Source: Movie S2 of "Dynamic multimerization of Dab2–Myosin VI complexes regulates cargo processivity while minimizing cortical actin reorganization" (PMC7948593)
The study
The authors use purified proteins, not living cells, to test how binding of the myosin-interacting region (MIR) of human Dab2 affects human full-length myosin VI, an actin-based motor: its assembly state, its movement on actin, and its effect on actin networks.

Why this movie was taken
It belongs to a set of three showing one spot in a two-colour single-molecule TIRF assay: Dab2 MIR-GFP channel, Cy3-myosin VI channel, and merge. From the listed order and the red-only frames, this file should be the Cy3-myosin VI channel; the supplement's numbering is inconsistent. Red reports Cy3-labelled full-length myosin VI. Biotinylated actin filaments are fixed to the coverslip but not visible here. The complex was added at 50 pM with 2 mM ATP. Single panel, a very small crop (14 by 26 pixels, 245 frames). The methods give 10 frames per second for this assay; no clock or scale bar is seen in the frames supplied.

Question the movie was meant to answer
What does the myosin VI signal at this spot do over time, in position and brightness, when Dab2 MIR is present?

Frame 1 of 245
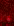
The system is a reconstituted motor: purified human myosin VI, carrying Cy3, with actin filaments fixed to the coverslip, ATP as fuel, and the MIR of the endocytic adaptor Dab2. Myosin VI is the myosin that walks toward the actin minus end, which in cells suits it to carrying endocytic cargo inward. In other work, full-length myosin VI without cargo is largely a folded monomer, its tail tucked back against the motor, and a lone head cannot walk processively. How an adaptor helps is debated: one study proposes that partners bind the folded tail and unfold it, exposing dimerisation sites (PMC9342898), while another finds that Dab2 can bind only after the motor has already been opened (PMC10593786). Either way, two heads could then alternate so that one stays attached. The experiment asks whether MIR-bound myosin VI stays put, lets go, or travels along actin.

At the start, myosin VI is held near the surface as one compact spot toward one end of the crop, above a dim, uneven background; freely diffusing motors would mostly blur out during the exposure. It is probably bound to actin, though the filament is unseen and sticking to the glass is possible. Weaker signal at the crop edges may be neighbouring molecules or noise. One frame cannot show movement, monomer versus dimer, or whether Dab2 is present; position and brightness steps over time must test the first two.

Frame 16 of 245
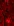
Myosin VI stays held near the surface for about 1.5 s (at the stated 10 frames per second), but not at one fixed point. The Cy3 spot can be followed throughout, which supports attachment rather than a motor drifting past. It keeps its place for the first second, then shifts by a little under half its own width toward the near end of the crop. It also jitters from frame to frame, so this could be the bound motor swinging on a loosely held stretch of filament as well as a few steps. In other work, walking myosin VI dimers cover very roughly 100 to 300 nm per second, so a short run is possible; only continued progress would tell the two apart.

With 2 mM ATP, a lone cycling head would be expected to let go within a fraction of a second. The longer hold therefore hints at two heads sharing the load, though rapid rebinding or sticking to the glass would look the same. Cy3 brightness dips and recovers, then ends brighter; this is probably noise or dye fluctuation, and not evidence of a second motor joining. The weak edge signals come and go, making stable neighbours less likely.

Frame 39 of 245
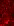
Myosin VI is still held at the surface about 3.8 s into the movie and makes no net progress along the crop. After its shift toward the near end by about 1.6 s, the Cy3 spot stays at that level, jittering to either side, and only slides sideways by about a quarter of its own width. A dimer walking at its usual pace would have crossed more than a spot width in these 2.3 s, so the earlier shift was not the start of a run.

A motor that stays attached but keeps jostling is probably swinging with a loosely fixed piece of filament, or waiting with its heads bound and its tail free. A motor stuck rigidly to the glass should jitter less, although uncertainty in locating the spot adds to the spread.

Cy3 is bright shortly before the end and then clearly dimmer, but still present. Dye fluctuation or loss of one of several dyes could explain this; a single dim sample does not show detachment or a dimer separating.

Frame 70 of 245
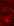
Myosin VI remains attached at the surface to about 6.9 s, and after holding its place it begins to move back toward the far end of the crop. The Cy3 spot stays at the same level until about 5.7 s, then retreats steadily by nearly half its own width. This cancels its first shift along the crop, but the motor ends about half a spot width to the side of where it sat at the start. It therefore has not simply swung back to its first position: it may now be on another part of the filament or a neighbouring one.

A dimer walking on one filament should keep heading toward the minus end; in other work its backsteps are occasional and short. The outward shift followed by a return is therefore better explained by wobble of the bound motor or a loosely fixed filament than by walking both ways. The return itself is gradual and one-way, so it could equally be a run just starting.

Cy3 dims and spreads around 5.4 s, brightens by 5.9 s, then fades again. The recovery favours dye fluctuation or noise over permanent dye loss, and the continued hold still cannot separate two-headed binding, rapid rebinding and sticking to the glass.

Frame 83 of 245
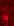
Myosin VI is still attached at about 8.2 s and has moved further toward the far end of the crop, so a run in that direction, left open in the last note, is now more plausible. The Cy3 spot moves about one pixel within the first 0.2 s, then creeps roughly another pixel by about 8 s and stays there, with little net sideways movement. The first shift is the least certain, because the spot was faint and smeared at the start.

Two successive shifts the same way fit a dimer beginning to walk toward the minus end, its earlier back-and-forth being wobble while anchored. The total, about two pixels, is no larger than the drift that later reversed, so filament movement or localisation error remains possible; continued advance would decide it.

Cy3 brightens early, fades, then brightens again, giving no sign of lasting dye loss or a changing number of motors.

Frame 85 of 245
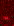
Myosin VI stays attached where it was, with no resolvable movement over these 0.2 s. The Cy3 spot keeps its position along the crop in all three consecutive frames, and its slight sideways change is no larger than the frame-to-frame variation in its shape. The run suggested in the last note therefore gains no support, but it is not ruled out either. In other work, dimers take steps of roughly 30 to 36 nm a few times per second, so a walking motor might take only one or two steps in this time, probably less than a pixel of travel (the pixel size is not given).

Cy3 ends somewhat dimmer, within the range of its earlier fading and recovery, so this does not indicate dye loss, a departing partner or detachment. The unbroken signal shows only that the motor remains held; whether by two heads, rapid rebinding or the glass is still open.

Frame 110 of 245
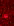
Myosin VI now appears to be travelling along actin. From about 8.4 to 10.9 s the Cy3 spot advances roughly two pixels toward the far end of the crop in small shifts, with a near-pause around 9.6 to 10.1 s and little net sideways movement. With the advance before 8.2 s, the travel now exceeds the earlier drift that reversed, so the return I attributed to wobble at 6.9 s may have been the start of this run.

Sustained one-way movement is what a dimer stepping hand over hand toward the minus end would produce; a motor stuck to the glass should not advance, and a lone head should let go. If pixels are about 100 nm (a guess), the speed is near 80 nm per second, slow but plausible for myosin VI. Filament or stage drift remains possible.

Cy3 recovers early from its dim start and then stays fairly bright, with no lasting step to suggest losing or gaining a motor.

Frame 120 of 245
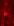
Myosin VI keeps travelling toward the far end of the crop, now somewhat faster. Between 10.9 and 11.9 s the Cy3 spot advances about two pixels with little sideways change, roughly as far as it went in the previous 2.5 s. It creeps about one pixel by 11.6 s, holds briefly, then shifts about another by the last sample. With the same guess of 100 nm pixels, this averages near 200 nm per second, within the range reported elsewhere for walking dimers.

Renewed advance after slow stretches fits two heads alternating toward the minus end, pausing while a head waits for ATP or a binding site. It makes sticking to the glass or wobble around one point less likely, though stage drift cannot be checked without a fixed neighbour. The final jump would need about three steps in 0.2 s, so localisation error probably exaggerates it.

Cy3 softens around 11.4 s and recovers, giving no sign of dye or motor loss. Whether MIR rides along cannot be judged in this channel.

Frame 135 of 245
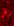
Myosin VI stays on its track and keeps advancing toward the far end of the crop, but more slowly. From 11.9 to 13.4 s the Cy3 spot gains only about one to one and a half pixels: it holds until 12.2 s, shifts by about 12.6 s, then changes little until a small advance at the last sample. The faster pace in my last note was therefore not sustained and may have been partly localisation error.

Without a reversal, the advance still favours a processive dimer over wobble or sticking to the glass, with stage drift untested. The holds would fit heads waiting for ATP or for the next actin site, but individual steps cannot be resolved.

Cy3 dims and spreads at 12.4 and 13.2 s and recovers each time, so neither dip marks dye loss or detachment. At the end, weaker signals appear behind and beside the motor; these could be newly landed myosins or noise, and one sample does not show a dimer splitting.

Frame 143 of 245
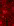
Myosin VI stays bound and creeps forward slowly from 13.4 to 14.2 s. The Cy3 spot gains a little under 100 nm on the guessed scale, mostly between 13.6 and 13.9 s, and keeps that gain to the end. That is about two steps of a dimer, so the motor has slowed rather than stopped. Short holds on either side of the advance would fit one head keeping its grip while the other waits for ATP or a reachable actin site; single steps are not resolved. Keeping the gained ground fits walking better than wobble around one point.

Cy3 in the motor dims and spreads at the last sample, as it has before recovering earlier, so detachment or dye loss cannot be called yet.

Of the extra signals in the last note, the one beside the motor is weaker, while the one behind recurs near the same place until about 14.1 s, suggesting brief binding by another myosin more than noise. A bright signal at the crop edge at 14.1 s lies level with it, and another at 14.2 s is well over a spot width further back. They are too far apart for one walking motor in 0.1 s, so at least two visiting molecules, or noise, are involved.

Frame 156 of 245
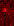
Myosin VI keeps travelling toward the far end of the crop, somewhat faster than in the last stretch. The Cy3 spot advances slightly by 14.4 s, then more clearly between 14.6 and 15.1 s, with only a small gain after that and little net sideways movement. The total is about 150 nm on the guessed scale, near 110 nm per second on average. Slowing and then speeding up without losing ground fits a dimer that keeps one head attached while it waits and then steps on, and shows that the slow stretch was not the end of the filament.

Cy3 recovers from its dim start and ends compact and bright, so that dip was neither detachment nor lasting dye loss. The signal at the crop edge behind the motor stays in the same place from 14.2 to 14.5 s and is gone by 14.6 s. This fits brief binding by another myosin better than passing diffusion or noise, though its identity is unproven.

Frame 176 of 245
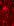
Myosin VI keeps walking toward the far end of the crop, more slowly and fairly evenly. The Cy3 spot creeps forward by a little over 100 nm on the guessed scale between 15.5 and 17.5 s, about 70 nm per second, still in line with its earlier path. The spot at the last sample is irregular in a noisy frame, so no separate jump can be read into it.

Adding up the advance since 8.2 s gives about 900 nm in 9 s on that scale. That is near 100 nm per second and roughly 25 to 30 steps without letting go. Such persistence is hard to explain with one head and fits a dimer, though several motors together are not excluded.

Cy3 changes shape but shows no lasting drop, so the motor has lost neither its dye nor its hold. A signal at the near edge at 15.8 s is gone by 16.2 s, probably a passing myosin or noise.

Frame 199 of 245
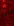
Myosin VI creeps forward, holds for close to a second, then moves on quickly toward the far end of the crop. The Cy3 spot gains about 100 nm on the guessed scale between 17.5 and 18.5 s, shows no clear progress until about 19.4 s, then advances by 150 to 200 nm by 19.8 s. That last burst lasts only a few frames, so localisation error probably exaggerates its speed. The total since 8.2 s reaches about 1.2 µm on the same scale, so this slow, interrupted progress still fits a processive dimer that waits without losing its grip. Such uneven movement is unlike steady stage drift.

Cy3 fades and breaks up at 18.6 s but is bright again at 19.0 s, so the motor neither detached nor lost its dye for good.

A faint signal far behind, roughly in line with the path, lasts from 17.5 to 18.6 s and may be another myosin briefly bound to the same filament. A second, off to one side at 18.6 and 19.0 s, is gone by 19.4 s, probably a transient visitor or noise rather than a departing partner. From about 19.7 s a further myosin signal sits at the crop edge ahead of the motor, nearly in line with its path.

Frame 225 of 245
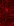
Myosin VI walks close to the far edge of the crop and its run then ends abruptly. The Cy3 spot gains about a pixel and largely holds until 20.7 s, then moves on and merges with the other myosin signal at the edge ahead, so the two cannot be separated cleanly from about 21.0 s. The walker is still bright at 21.2 s, fades by 21.5 s and is gone at 21.6 s, from a place nearly a spot width short of the edge. Walking that remaining distance in 0.1 to 0.2 s would be far too fast, so it more probably let go or its dye went dark. In the companion movie of the same spot, Dab2 MIR-GFP on the walker disappears in the same frame, which favours release of the whole complex over Cy3 bleaching. The signal at the edge outlasts it, to about 22.0 s, and so probably belongs to a separate motor.

From 22.0 to 22.4 s a spot sits mid-crop, nearly two spot widths behind and half a width to the side. Walking cannot cover that in half a second, so this is probably another myosin landing, though detachment, diffusion and rebinding would look the same.

A further signal near the side edge stays put from 20.5 to 21.5 s and is lost in the same instant as the walker. It probably bound briefly without walking, perhaps as a lone head or on the glass, and argues against stage drift causing the last advance. The shared ending may be coincidence; a brief loss of focus is less likely because the edge signal remains.

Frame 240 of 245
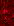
The walking myosin VI does not return, so its run is over within this crop. No steady Cy3 spot occupies its path from 22.6 to 23.6 s, longer than any earlier fade. Because it vanished short of the edge, letting go of actin or loss of its dye signal remains more likely than walking out of view.

The later mid-crop arrival, held for about 0.5 s and already weakening at 22.3 and 22.4 s, is not resolved by 22.6 s. It showed no resolvable walking, so it was probably a myosin with a brief hold on actin or the glass, although bleaching would also end the signal.

At 23.8 s a faint Cy3 signal appears within a pixel or two of that place and at 23.9 s it is bright, but broad, with two peaks across the track. A new landing, rebinding or dye recovery could each explain it; one bright sample cannot establish two motors or a separated dimer. Signals near both ends and the side come and go meanwhile, probably passing myosins or noise. Only the first motor showed a sustained run.

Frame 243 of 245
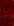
Myosin VI does not settle where Cy3 reappeared at 23.9 s. The broad, two-peaked signal is already much weaker 0.1 s later, only a faint smear at 24.1 s, and indistinct from background by 24.2 s. A lone head released quickly by 2 mM ATP, or a folded monomer diffusing close to the glass, could give so short a visit, as could noise; bleaching cannot be excluded. The signal thus gains no support as a lasting new landing or recovery of the earlier dye.

The two weak peaks lie further apart at 24.0 s, by roughly four pixels. With the guessed 100 nm pixels that is far beyond the reach of one dimer, so they are better read as separate molecules or noise than as two heads parting.

A signal at the side edge is present at 23.9 s, weak or absent next, then back near the same place by 24.2 s, perhaps repeated brief binding. No new run begins, and the first walker does not reappear.

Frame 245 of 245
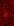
A weak myosin VI signal appears mid-crop in the last two frames, but not where the last one was. Cy3 is indistinct at 24.2 s, forms a compact spot at 24.3 s, and stays within about a pixel at 24.4 s, though stretched along the crop. It lies most of a spot width toward the near end from the place lit at 23.9 s, about 300 nm on the guessed scale. A blinking dye on a motor that stayed bound there would reappear in place, so a separate landing, or a motor that released and rebound, is more likely. Noise is not excluded for so faint a signal, and two frames cannot show walking or dimerisation.

The side-edge Cy3 signal persists within about a pixel from 24.2 to 24.4 s, making brief attachment to actin or glass somewhat more likely than noise.

The first walker is not seen again. Its long, mostly one-way and interrupted run remains the main evidence here, consistent with processive dimeric myosin VI. This channel alone cannot show that Dab2 MIR travelled with it, and showing that MIR caused the dimerisation needs a no-MIR control.

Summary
Myosin VI uses ATP to walk toward the actin minus end. In other work, the full-length motor is often a folded monomer, and an open, dimeric form can walk because one head holds while the other steps; whether Dab2 itself opens the motor or binds only once it is open is debated (PMC9342898, PMC10593786). Here one Cy3-myosin VI stays attached from the start. It shifts a little toward the near end between about 1.0 and 1.6 s, then stays at that level, jittering, until about 5.7 s. It then moves toward the far end, almost without interruption, along a nearly straight, slightly slanted path that runs beside its starting point. By about 21.3 s it has covered roughly two-thirds of the crop's length, about 1.1 to 1.2 pixels per second, with slow stretches and a hold at about 18.5 to 19.4 s. It fades and is gone at 21.6 s, nearly a spot width short of the crop edge, so release or loss of its dye is more likely than walking out. Other myosin signals appear briefly, at the side from 20.5 to 21.5 s, at the edge ahead from 19.7 s, mid-crop at 22.0 to 22.4 s and from 23.8 s, without a sustained run.

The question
The movie largely answers this. Position is clear: the myosin VI signal stays attached, then moves one way for about 15 s, as frames 83, 135 and 199 show, and is lost from its path at 21.6 s. This fits a processive dimer. Stage drift is unlikely, because signals in the same field, including several in the GFP channel, stay put while the motor advances. Filament polarity is unseen and pixel size unknown, so direction relative to the minus end and true speed are unproven. Brightness is less informative: Cy3 fades and recovers repeatedly, with no lasting step during the run to count dyes or motors. In the companion movie of the same spot, Dab2 MIR-GFP follows the same path and disappears in the same frame, so MIR rode with this motor. Whether MIR caused dimerisation or movement still needs a no-MIR control.

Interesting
1. Restless hold before the run: for almost 6 s myosin VI stayed attached but jittered along the crop about twice as much from frame to frame as it did early in its run. It could have been swinging on a loose filament, or waiting for a partner before moving to firmer actin. Moderate confidence in the change, low in cause. Test: visible actin, two-colour myosin mixtures and sub-pixel tracking across many runs.

2. Adaptor signal that dips in mid-run: in the companion channel MIR-GFP becomes weak or lost from about 13.2 to 14.2 s and then returns, while Cy3-myosin VI stays bright and keeps creeping forward. GFP could have blinked, or one MIR could have left and another bound. Low confidence in cause. Test: many runs, a photostable label, and dip frequency at varied free MIR.

3. Visitors that do not walk: the side visitor carried no detectable GFP, whereas the mid-crop one at 22.0 to 22.4 s coincided with GFP, yet neither advanced measurably. Bound MIR may therefore not suffice for a run, or these visits were too short to show one. Low confidence. Test: dwell and run statistics sorted by GFP, with and without MIR and on actin-free glass.

